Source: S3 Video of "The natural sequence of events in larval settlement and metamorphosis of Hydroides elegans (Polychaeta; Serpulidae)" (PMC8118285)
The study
The authors film larvae of the marine tube-dwelling worm Hydroides elegans on natural biofilms, on biofilms of the bacterium Pseudoalteromonas luteoviolacea, or in a crude suspension of that bacterium's tailocin arrays (phage-derived contractile structures), and record what the larvae do.

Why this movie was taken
It tests the tailocin preparation on a 2-day-old trochophore larva, too young to undergo metamorphosis. The larva swims with a band of ciliated cells, the prototroch; it also has a ciliated food groove. Single-panel transmitted-light view on a Zeiss microscope (bright-field, phase- or interference-contrast; which one is not stated), filmed with a Canon camera. There is no fluorescent marker; colours are not reporters. The label FGC, if shown, means food-groove cell. The preparation also contains other bacterial products. Time scale, scale bar and time since exposure are not given. It is unsure whether all shots show the same larva or one continuous recording.

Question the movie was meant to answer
What, if anything, happens to a precompetent larva's body, cilia and ciliated cells during exposure to the preparation?

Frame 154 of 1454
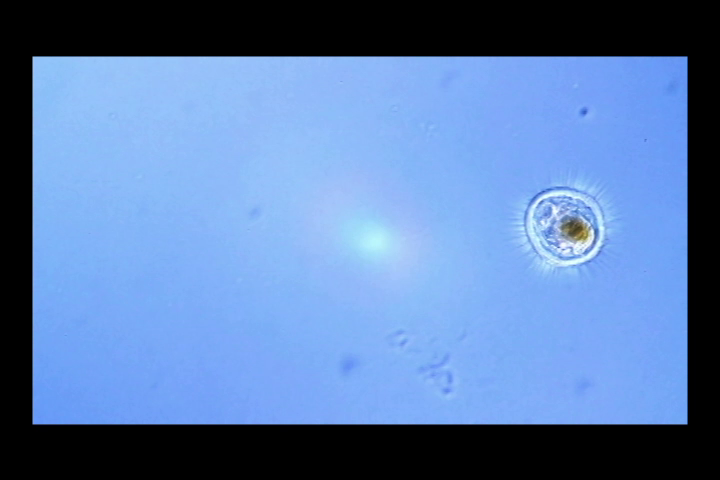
This larva is the unexposed control: the opening title card reads "NO Tailocin Arrays", so its intact, fully ciliated body sets the reference for any later damage. A *Hydroides* trochophore swims and gathers food with its prototroch, an equatorial belt of large multiciliated cells whose long cilia beat in coordinated waves; the shorter cilia of the food groove help carry captured particles to the mouth. Here long cilia radiate around almost the whole circumference, which suggests we are looking roughly along the body axis with the prototroch as the outer ring. The pale rim is continuous and smooth, with no cells visibly bulging or detaching. The dark brown mass inside is probably the gut with ingested algae, meaning the larva has been feeding. One still cannot show whether the cilia are beating.

At two days the larva is too young to metamorphose. In competent larvae, the arrays trigger metamorphosis by delivering the effector Mif1 (PMC6748791), and the prototroch is normally lost; they can also carry a nuclease toxic to several eukaryotic cell types (PMC6748822). The test is therefore whether ciliated cells respond without a developmental programme ready to run. A control without any preparation cannot separate the arrays from other bacterial products in a crude suspension.

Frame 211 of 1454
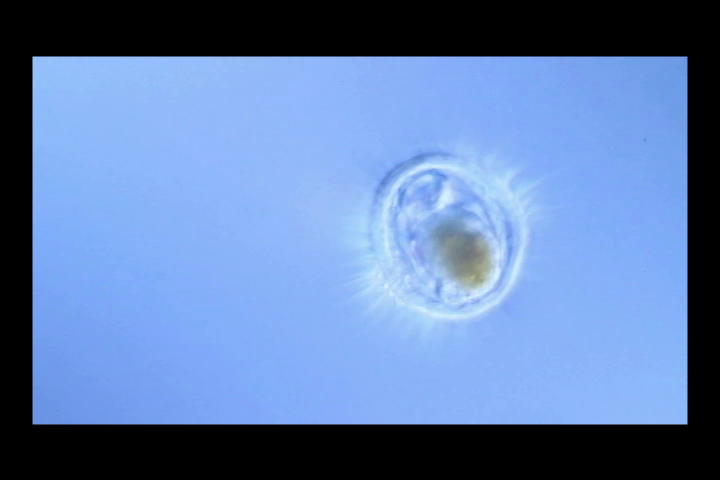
The prototroch of the unexposed larva is beating and driving the body through most of a full turn at a fairly even rate while it barely leaves its spot. The off-centre gut mass works as a pointer, sweeping steadily in one direction around the body while nearby particles stay put, so a drifting current is not turning the larva. At this pace one turn takes about 60 frames. Trochophores typically spin about their long axis as they swim, because the ciliary stroke is slightly oblique to that axis. Spinning with the ciliary ring outermost therefore supports the end-on view proposed earlier. The larva is probably pressing against the slide or coverslip, which would turn its forward thrust into rotation on the spot.

The rim stays smooth throughout the turn, as expected of healthy ciliated cells. The last view is a cut to higher magnification, perhaps of another larva. Its longer-looking ciliary tufts on opposite sides and fine granules along one edge cannot be read as change, since focus and tilt also differ.

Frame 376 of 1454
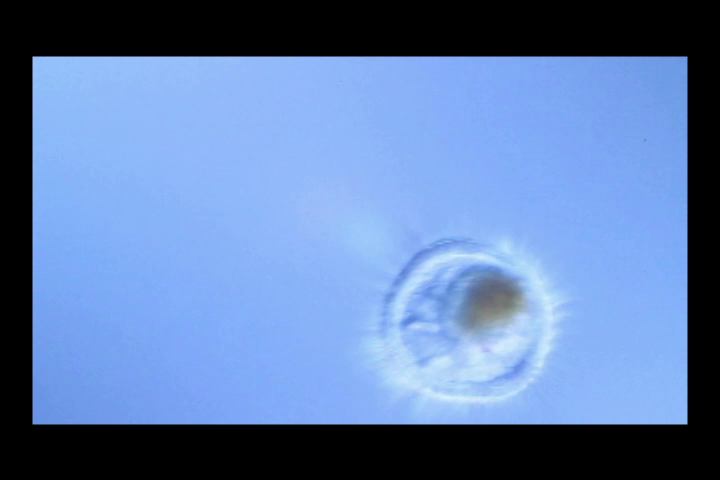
The prototroch of the unexposed larva is still driving it. The gut mass sweeps around the body through roughly one and a quarter turns, always in the same direction and at a fairly even rate, so the ciliary belt is keeping up sustained, coordinated thrust. One turn now takes about 140 frames, less than half the rate in the first shot. A healthy larva's spin can therefore vary this much between shots, with tilt, contact with the glass or playback speed. During the second half the larva also slides about half a body width sideways. A slight tilt would probably be enough to turn some thrust into travel, although a moving stage cannot be excluded.

Partway through the turn, long ciliary tufts stand out at regular spacing around most of the rim, with a comb-like row at their bases. This fits a closed belt of multiciliated cells whose cilia work in bundles. The tufts look fainter at the end, but the larva is still spinning, so a change of focus or tilt explains this better than ciliary loss. The rim shows no bulging or shed cells, which is the normal state to compare with later views.

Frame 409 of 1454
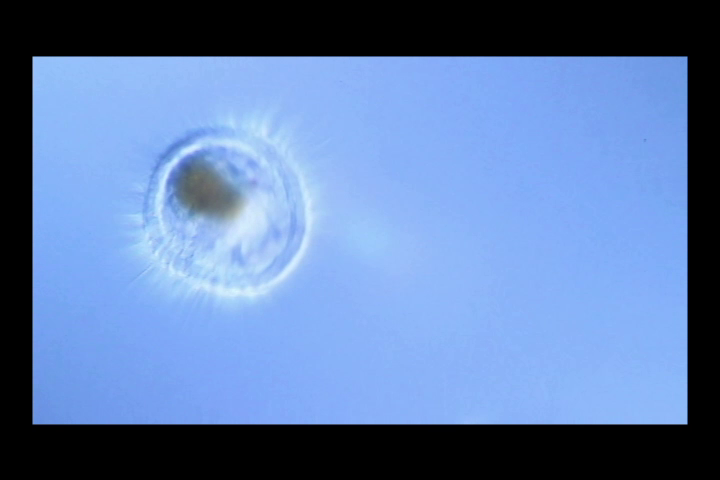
The prototroch is still turning the unexposed larva at an unchanged pace, so its ciliated cells show no loss of propulsion. The gut mass sweeps about a quarter turn in one direction, close to the rate of the previous interval. Meanwhile the larva shifts roughly one and a half body widths, fastest at first and smeared only along the direction of travel. Because this lurch comes without any matching change in spin, it was probably the operator moving the stage. The slower drift that follows may be swimming.

Long tufts show best on two opposite sides of the belt, and those sides stay nearly fixed as the body turns beneath them. Individual cells therefore seem to gain and lose visible cilia as they pass, which points to tilt or optical contrast and argues against bald patches. The rim remains continuous, with no cells swelling or coming away, so the control ends with its ciliary belt intact.

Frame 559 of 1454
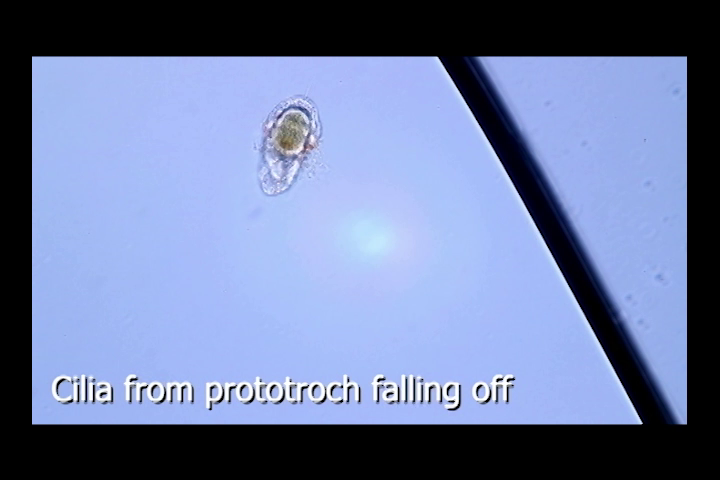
The prototroch is now breaking down: 15 minutes after exposure to the tailocin preparation, according to the title card, this larva lacks the smooth, fully ciliated outline of the unexposed control. Granular material clings to both flanks at the body's waist and lies scattered beside one of them. That is plausibly where the prototroch sits in side view, and the caption says its cilia are falling off. The long radiating tufts are no longer evident, though the side-on view would also make them harder to see. The gut remains a compact, well-bounded mass, so damage looks concentrated at the surface.

This location fits what is known of the arrays: on competent *Hydroides* larvae they bind prototroch and metatroch cilia more than head or body, and pores form in the ciliary membrane (PMC11796346). Cilia may be severed from living cells, as stressed ciliated cells often do, or the cells may be rupturing; the granules alone cannot settle which. In a companion film, a competent larva also sheds cilia within 8 minutes of exposure and goes on to metamorphose. The new point here is that ciliary loss does not need competence. Other products in the crude preparation remain possible causes.

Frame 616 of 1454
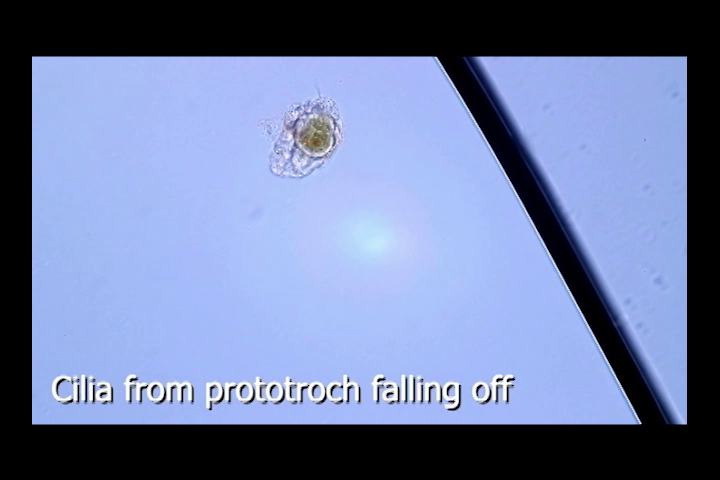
The prototroch debris remains tethered to the larva while the body still turns, so the damaged surface is loosening but the animal has not stopped moving. The granular cluster that lay along one flank gives way to one on the opposite flank. By the end it stands off as a frayed clump, joined to the body at its waist. A dark eyespot also comes into view near the rim of the broad end and shifts across it, as a roll about the long axis would produce. The surroundings hardly move, so the stage does not explain the turn; surviving cilia, perhaps on remaining prototroch cells, could drive it.

The clump's cohesion suggests ciliary bundles or cell fragments held by mucus or membrane. It does not by itself mean that cells are breaking up: in a companion film, cilia shed by a competent larva also stay together as a frayed mass. The eyespot marks the broad end as anterior, so the thin filament projecting from it is probably the apical tuft, although a leftover ciliary bundle is not excluded.

The body also looks shorter and lumpier, but tilt and refocusing partway through could produce much of that, so contraction or wider epithelial damage is unproven. The gut remains compact.

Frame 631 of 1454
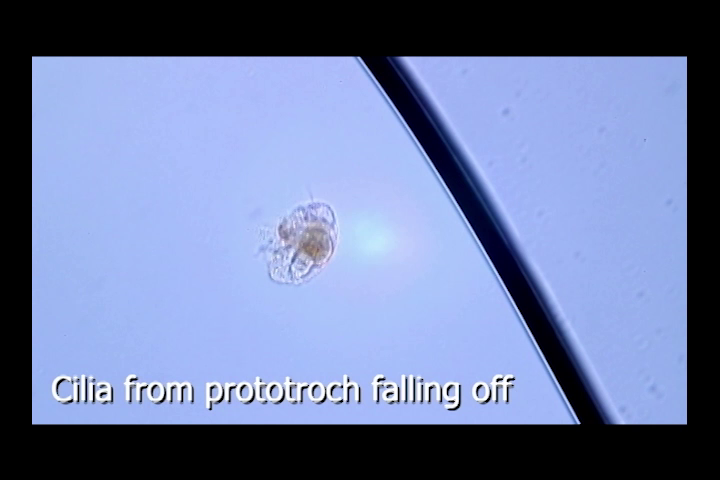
The larva shows no new response over this brief interval and barely swims. Its displacement of about one body length is nearly matched by the specks beyond the drop or bubble edge, so the stage was moved and the larva carried with it; its own advance is at most a tenth of a body length, toward the filament. Within the body, the filament still projects from the broad end, the gut keeps its place, and the frayed clump stays on the same flank at the waist. Any rolling is therefore slight here, so the turn seen earlier was not obviously kept up, though the interval is too short to say that the remaining cilia have stopped.

The clump still looks like loose granules and strands beside the prototroch region. Because water and larva moved together, its staying put is only weak evidence for a tether. A brown lobe is now plainer on the flank at the clump's base. It lies well behind the eyespot, so it is probably the mouth or prototroch flank and not an eye. The gut's softer boundary probably reflects refocusing or a small tilt and does not show that damage has reached internal tissue.

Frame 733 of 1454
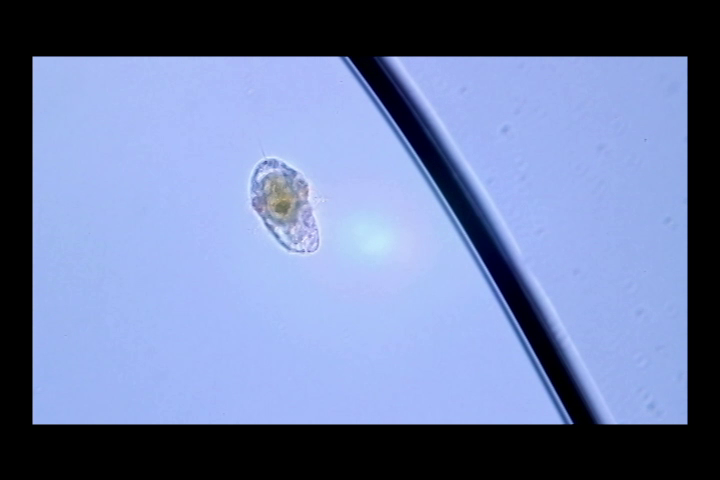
The damaged larva is still swimming weakly and rolling. Measured against the specks beyond the drop edge, it advances roughly half a body length toward the filament-bearing end, mostly late in the interval; the stage drifts slightly the other way, so it cannot account for the travel. The frayed clump fades from one flank, and strands then stand out from the opposite flank, as a roll about the long axis would produce. Some cilia, on surviving prototroch cells or elsewhere, are therefore probably still beating, so the pause noted earlier was not paralysis.

The filament, lost from view briefly, reappears at the same leading pole. That fits an apical tuft better than a stray prototroch bundle, which should swing around with the waist.

The body now looks longer and slimmer with a compact gut, so the earlier shortening was mostly tilt or a reversible contraction. Less debris is visible, but whether it has detached or is hidden by the turn is unclear. Damage still appears concentrated at the ciliary belt.

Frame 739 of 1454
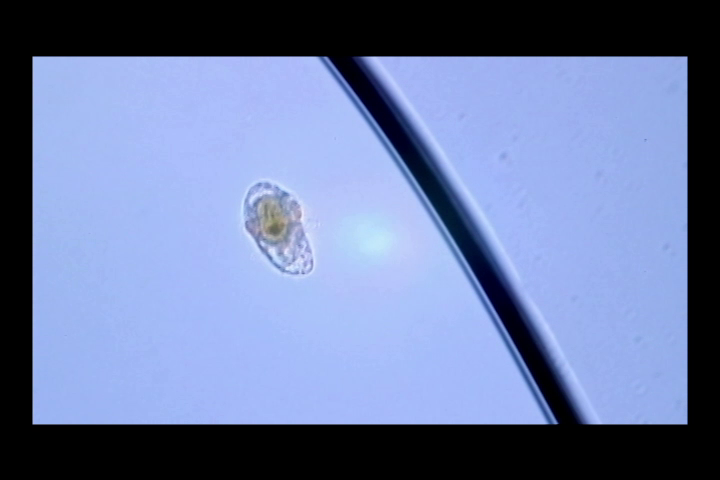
The larva shows no new response over this very short interval. Its body shifts by about a quarter of a length, but the drop edge and the specks beyond it move in the same direction by nearly the same amount, so most of this is stage movement. Its own forward progress is about a tenth of a body length, in keeping with the weak swimming just seen. The gut keeps its place and the same flank carries the frayed strands at the waist, so there is no clear roll. The strands thus remain near the prototroch while the field moves, but this adds little evidence for a tether because the water moves too.

The apical filament fades from view, but slight defocus or motion blur could hide so fine a structure, so this is not evidence of shedding.

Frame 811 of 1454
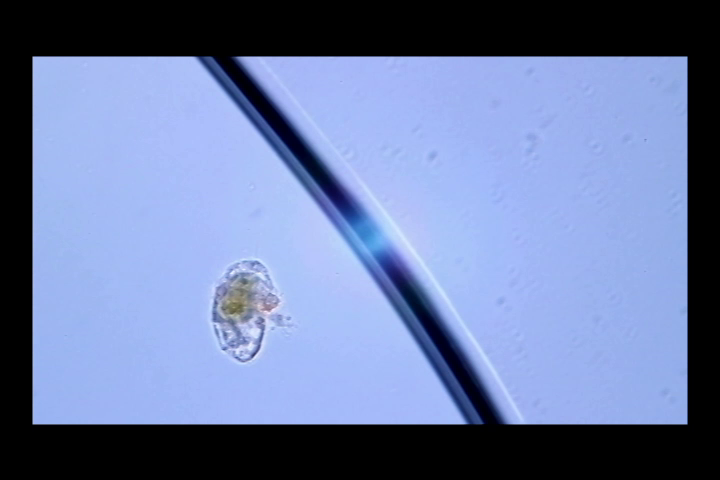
The injured larva still has working cilia and keeps rolling, bringing its damaged side back into view. An early stage shift carries the larva and drop edge together. Once the edge and the specks beyond it are still, the larva advances nearly half a body length toward its broad, anterior end, so weak forward swimming is well supported.

As it moves, the body tilts and rolls, bringing a pigmented lobe out beside a notch at the waist, with the frayed clump attached or lying against it. The same pairing of lobe and clump was seen earlier on the opposite flank. The lobe is therefore more likely a lasting feature of one face of the larva, probably the mouth region or prototroch flank in profile, than cells newly bulging from the epithelium. The debris lying against it places the loss in or near the mouth and food groove.

The gut boundary also looks less crisp, but the change of view could explain that, so internal injury is unproven.

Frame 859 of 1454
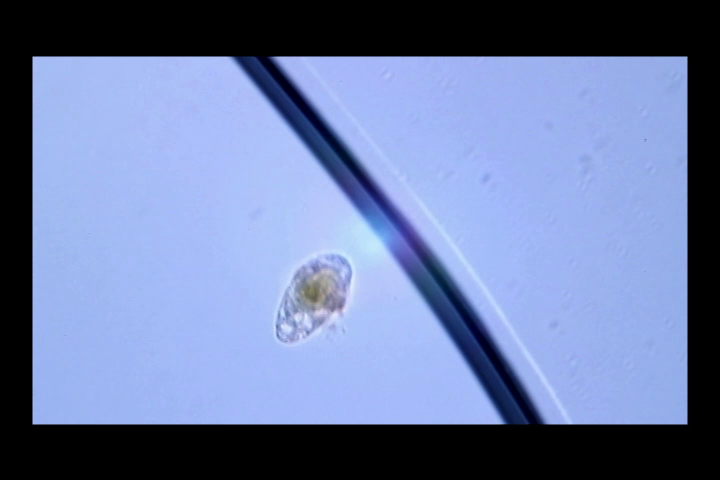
The larva is still swimming and slowly turning, so the prototroch injury has not stopped all of its cilia. Relative to the specks beyond the drop edge, it advances about a quarter of its length toward the broad, anterior end, and its long axis swings gradually. A faint filament shows at that leading pole partway through, consistent with a surviving apical tuft.

As the body turns, the pigmented lobe sinks back into the flank, the notch beside it closes, and the gut regains a rounded boundary. This reversal supports the mouth region or prototroch flank seen in profile, and shows that the blurred gut was only a view change.

The frayed material shrinks to a few short strands still at the waist. No fragments visibly drift off, so the roll has probably hidden most of it. The clear, rounded compartments now plainer toward the rear could be normal tissue spaces or swollen cells.

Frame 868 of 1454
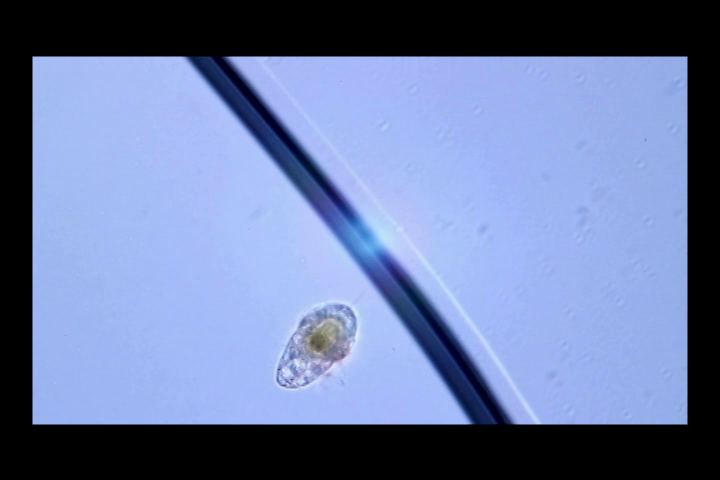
The larva shows no new response over this brief interval. Its displacement of roughly half a body length is almost fully matched by the specks beyond the drop edge, so the stage carried it. Any swimming of its own is only a few percent of its length, too little to judge whether the surviving cilia are still beating.

A sharper focal plane late in the interval brings back the thin filament at the leading pole, further support for an intact apical tuft that only drops out of focus. The gut now shows a crisp pale wall around its brown contents, so this organ appears structurally intact even though the ciliary belt is frayed. Short strands remain at the same flank of the waist, with none seen drifting free.

The large clear compartments noted toward the rear now resolve into a finer mosaic. This weakens the swollen-cell reading and favours normal tissue spaces or cell borders seen at different depths.

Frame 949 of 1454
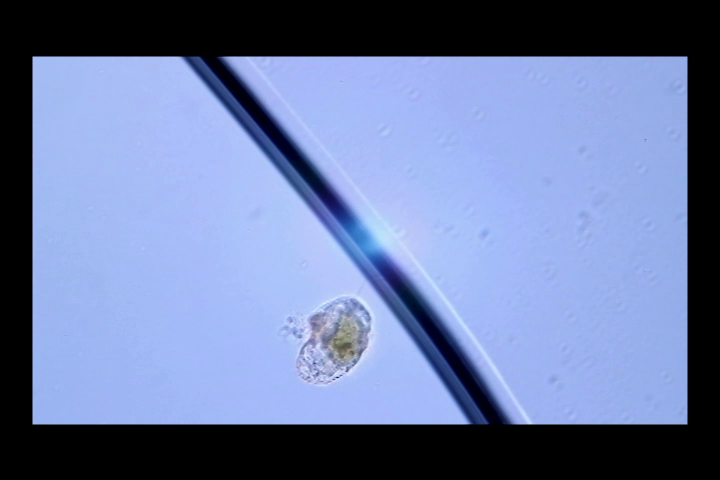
The larva is still rolling under ciliary power, and the roll shows that the prototroch debris is attached to it. With the drop edge and the specks beyond it nearly still, the strands on one flank fade while a stubby tuft rises on the opposite flank, then spreads into a granular clump at a notch in the waist. Material that swings round with the body through still water must be tethered, probably by membrane, mucus or a remaining cell base. The clump seen earlier was therefore at least partly hidden, not lost.

The notch and pigmented lobe return with it, as does the blurred, irregular gut outline. Their recurrence favours one face of the larva coming into view, possibly the mouth and food groove, over new swelling or gut injury. The shorter, broader outline fits tilt too.

The apical filament stays at the leading pole. Roughly half a turn takes this whole interval of about 80 frames, against about 30 and 70 frames in the two shots of the unexposed larva. If playback rates match, this roll is slower than the first control shot but close to the second, so it alone does not prove reduced thrust. Forward travel is only about a tenth of a body length.

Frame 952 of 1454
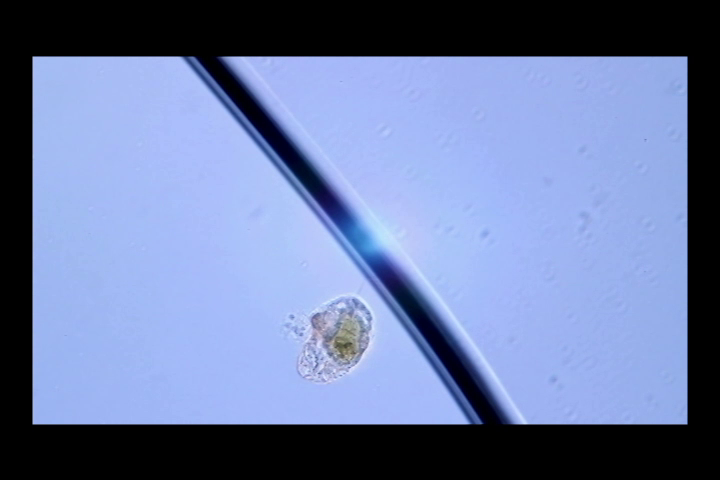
The larva shows no new response over these three frames. The body and the specks beyond the drop edge keep their places, while the edge itself changes its banding, so the operator has refocused and the stage has hardly moved.

The new focal plane shows the injured side a little better. The pigmented lobe now stands out beside a sharper notch at the waist, probably the mouth or food-groove region beside the prototroch. The frayed clump just outside it consists of several small rounded granules among finer strands. Rounded bodies suggest membrane-bound cell fragments or swollen ciliary remnants, which modestly supports cell breakup over clean shedding of single cilia, though bacterial debris caught in mucus could look similar.

The apical filament persists at the leading pole, and the gut remains one coherent mass. The deeper-looking notch follows the refocusing, so it is not evidence of contraction.

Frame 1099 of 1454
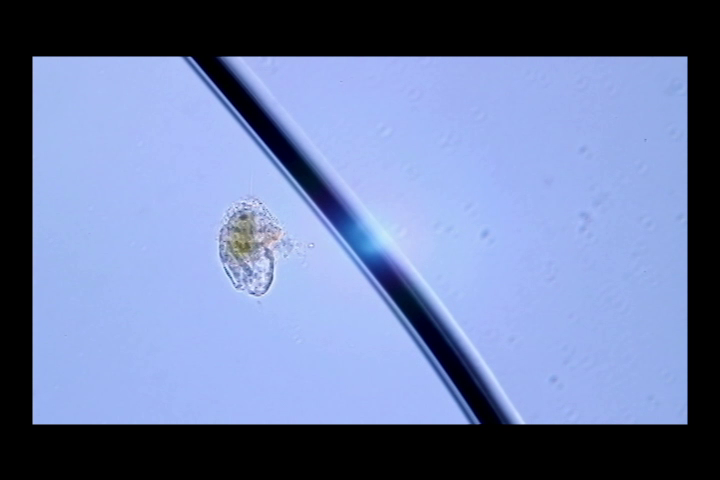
The injured larva still swims under its own ciliary power, but its roll is slow and uneven. With the drop edge and the specks beyond it fixed, it travels about 1.2 body lengths, broadly toward the filament-bearing end, its clearest swimming since exposure. Its heading swings to one side and partly back, while the body completes about half a roll early on and then shows nearly the same face. The view reached during that roll repeats the one seen about 270 frames before, so a full turn took that long, against about 60 and 140 frames in the two shots of the unexposed larva. If playback rates match, the rolling drive is now at most half of normal. Patchy ciliary loss could weaken and unbalance thrust this way, though steering or contact with the slide could too.

The pigmented lobe and frayed clump cross to the opposite flank together, then stay paired. This ties the debris to one sector, possibly the mouth and food groove, more than to the whole prototroch. Late on, the clump stretches outward into a loose trail with a round granule at its far end, suggesting cell fragments held by mucus or membrane; complete detachment is not shown.

The front rim ends up beaded, perhaps from epithelial blebbing, but focus and viewing angle also change. The persistent filament still supports an intact apical tuft.

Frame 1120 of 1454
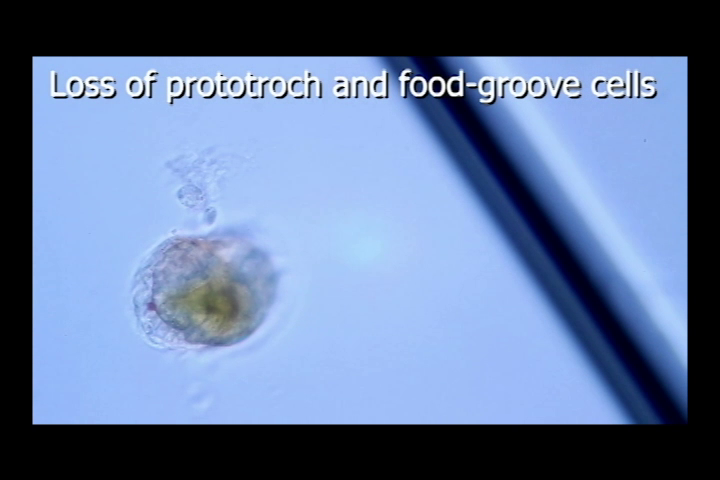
The larva is losing whole ciliated cells, or large pieces of them, and not just cilia. At higher magnification, the material beside the body includes a large rounded body with granular contents, nearly one-fifth of the larva's width, and a smaller oval one next to the surface, with a loose cloud of granules and strands beyond. The title names them as prototroch and food-groove cells, but the view does not show which is which. Cells probably round up as their junctions or basal attachments fail, while others, or their shed cilia, form the cloud. The detachment itself is not seen. In a companion film, a competent larva also releases food-groove and then prototroch cells, 9–10 minutes after exposure, so this younger larva is shedding the same cell types.

The larva and drop edge shift together, so the stage is moving. The eyespot keeps its place and the cluster stays close to the same flank, so no sustained roll or swimming is evident. The rim beside the eyespot looks lumpy, possibly further loosening, while the gut remains a coherent mass. The cut may also change time or larva, so the rounder body need not be contraction.

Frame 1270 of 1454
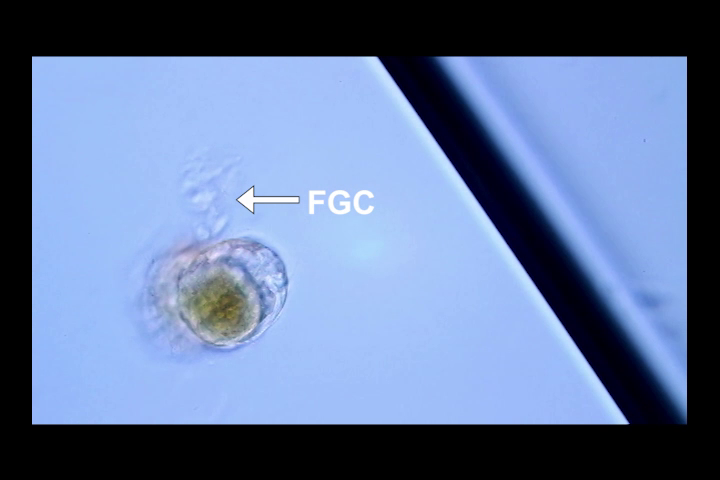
The larva shows no further cell loss here, but the label now identifies the shed cluster as food-groove cells, settling what the last note left open, at least for this group. This fits the earlier suggestion that the tethered debris belonged to the mouth and food-groove sector. A third, smaller rounded cell comes into view against the body surface when the focus shifts. The three cells then form a short chain from the flank outward, as if one sector had peeled away in series. The cluster stays beside the same flank and softens only as the operator focuses through the animal, so the cells are not visibly dissolving.

The eyespot returns to the same place when its plane comes back, so the larva is not rolling and hardly swims; weak cilia, contact with the slide or confinement could all explain that.

In the last focal plane, the gut has a rounded, pale wall around its contents, with clear space between it and a smooth body wall, while the eyespot end blurs. The larva therefore lies tilted in depth, which explains its rounder outline better than contraction. The surface that is in focus looks intact, so damage still seems selective for ciliated feeding and swimming cells.

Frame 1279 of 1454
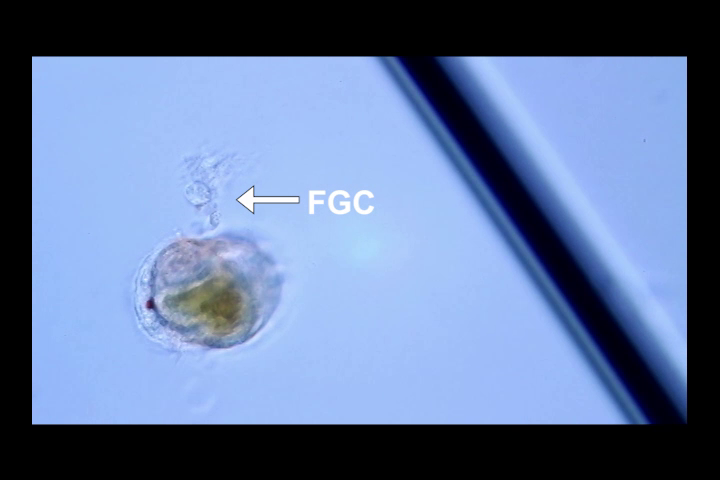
The larva shows no new cell loss; the operator has focused back from the gut to the eyespot level, and the shed food-groove cells sharpen in the same plane. They therefore lie beside the anterior part of the body at about the eyespot's depth. The largest is still round, with a distinct outline and granular contents, and a smaller oval one sits nearer the surface. Such outlines suggest that some cells came away whole and rounded up with their membranes still closed, while the looser strands beyond them are probably cilia, mucus or remains of ruptured cells.

The eyespot reappears where it was before and the cluster holds its position, so the larva is neither rolling nor swimming appreciably.

The rim beside the eyespot is again granular and lumpy outside a smoother inner contour. This may be loosening epithelium or remaining prototroch cells, so the last note's case for selective damage applies only to the smooth rear surface. The gut's irregular outline comes with the focus change and is not evidence of injury.

